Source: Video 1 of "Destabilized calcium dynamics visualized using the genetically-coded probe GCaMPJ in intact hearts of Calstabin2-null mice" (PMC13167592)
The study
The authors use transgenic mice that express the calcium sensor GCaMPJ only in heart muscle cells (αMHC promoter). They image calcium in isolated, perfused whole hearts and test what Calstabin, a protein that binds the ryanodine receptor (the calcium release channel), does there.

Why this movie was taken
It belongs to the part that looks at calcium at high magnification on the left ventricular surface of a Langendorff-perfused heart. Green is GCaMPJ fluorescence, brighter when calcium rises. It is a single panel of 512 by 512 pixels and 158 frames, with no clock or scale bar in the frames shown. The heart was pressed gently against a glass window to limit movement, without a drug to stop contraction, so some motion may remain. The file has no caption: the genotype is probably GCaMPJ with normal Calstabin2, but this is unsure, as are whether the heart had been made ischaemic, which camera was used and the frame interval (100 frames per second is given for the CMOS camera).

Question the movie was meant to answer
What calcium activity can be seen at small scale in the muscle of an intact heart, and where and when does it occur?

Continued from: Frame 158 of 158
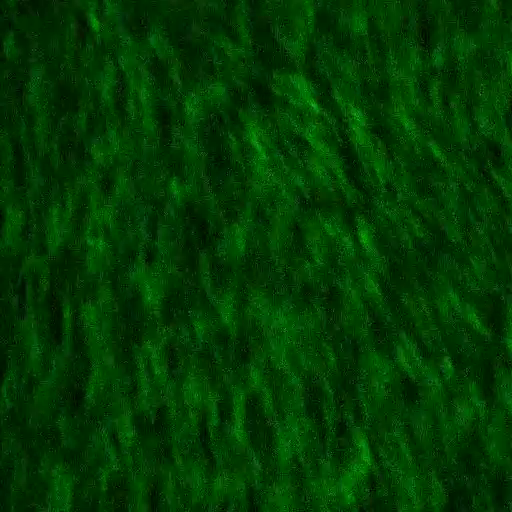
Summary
Ventricular myocytes release calcium from the sarcoplasmic reticulum in two ways here. In a beat, an action potential probably opens L-type channels, and the entering calcium opens ryanodine receptors in every cell. GCaMPJ brightens across the sheet in one or two frames, at frames 23, 52, 101 and 147. The lower muscle jumps sideways by about a cell width at each upstroke and is back at rest about four frames later, while GCaMPJ falls with a time constant of about seven frames. The visible decline, probably driven mainly by SERCA, may therefore be prolonged by slow sensor unbinding.

Between beats, single myocytes release calcium out of step, as short zones that lengthen or shift along the cell like calcium waves. This activity precedes the first beat and is first visible again about 14 or 15 frames after each of the first three, mainly in the upper fibres. During the long pauses (frames 83 to 100 and 130 to 146) more cells join, while the lower middle stays mostly quiet. Each beat hides the local pattern, and the muscle then clears calcium without visible waves. The recording ends during the fourth decline.

The frame interval is unsure. At 10 ms, waves would cross a cell more than ten times faster than the usual 100 micrometres per second [PMC5932313] and the twitch would be very brief, so the interval is probably several times longer and no times in seconds are given.

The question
The movie answers this partly. It clearly shows beat-wide transients and, between them, asynchronous wave-like release confined to parts of myocytes or single cells. Frames 1 to 22, 38 to 51, 65 to 100 and 116 to 146 show the local release, and frames 23, 52, 101 and 147 show the beats. Local release is diastolic, begins mainly in the upper fibres and is sparse in the lower middle. Sparks cannot be confirmed, and motion at each upstroke, focus and the unknown scale and frame interval prevent firm wave speeds. The frames cannot show whether such release is normal, ischaemic or caused by handling, nor what Calstabin2 does to it.

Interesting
1. Local release restarts after a similar delay following both 29- and 49-frame intervals, and one upper site is among the first after both the second and third beats. Recovery of receptors and stores since the last beat may set the clock; in rat trabeculae given isoproterenol and caffeine, spontaneous contractions also follow a refractory period after each twitch [PMC6062622]. Moderately sure: only three delays, and the fading background could mask early events. Test: vary pacing intervals, image store calcium and slow SERCA with a low dose of inhibitor.

2. The upper fibres lead repeatedly, while lower middle cells stay mostly quiet yet respond to every beat. This suggests a lasting local difference in calcium load or receptor leak, perhaps from pressure or poor perfusion. Fairly sure of the pattern, unsure of the cause. Test: move the window, map perfusion and repeat in other hearts.

3. In one upper file, release in one myocyte is followed by a zone just beyond its end (frames 84 to 89). Calcium might cross gap junctions, but independent firing is equally possible. Low confidence. Test: faster imaging with labelled cell borders, comparing end-to-end delays with chance before and after gap-junction block.

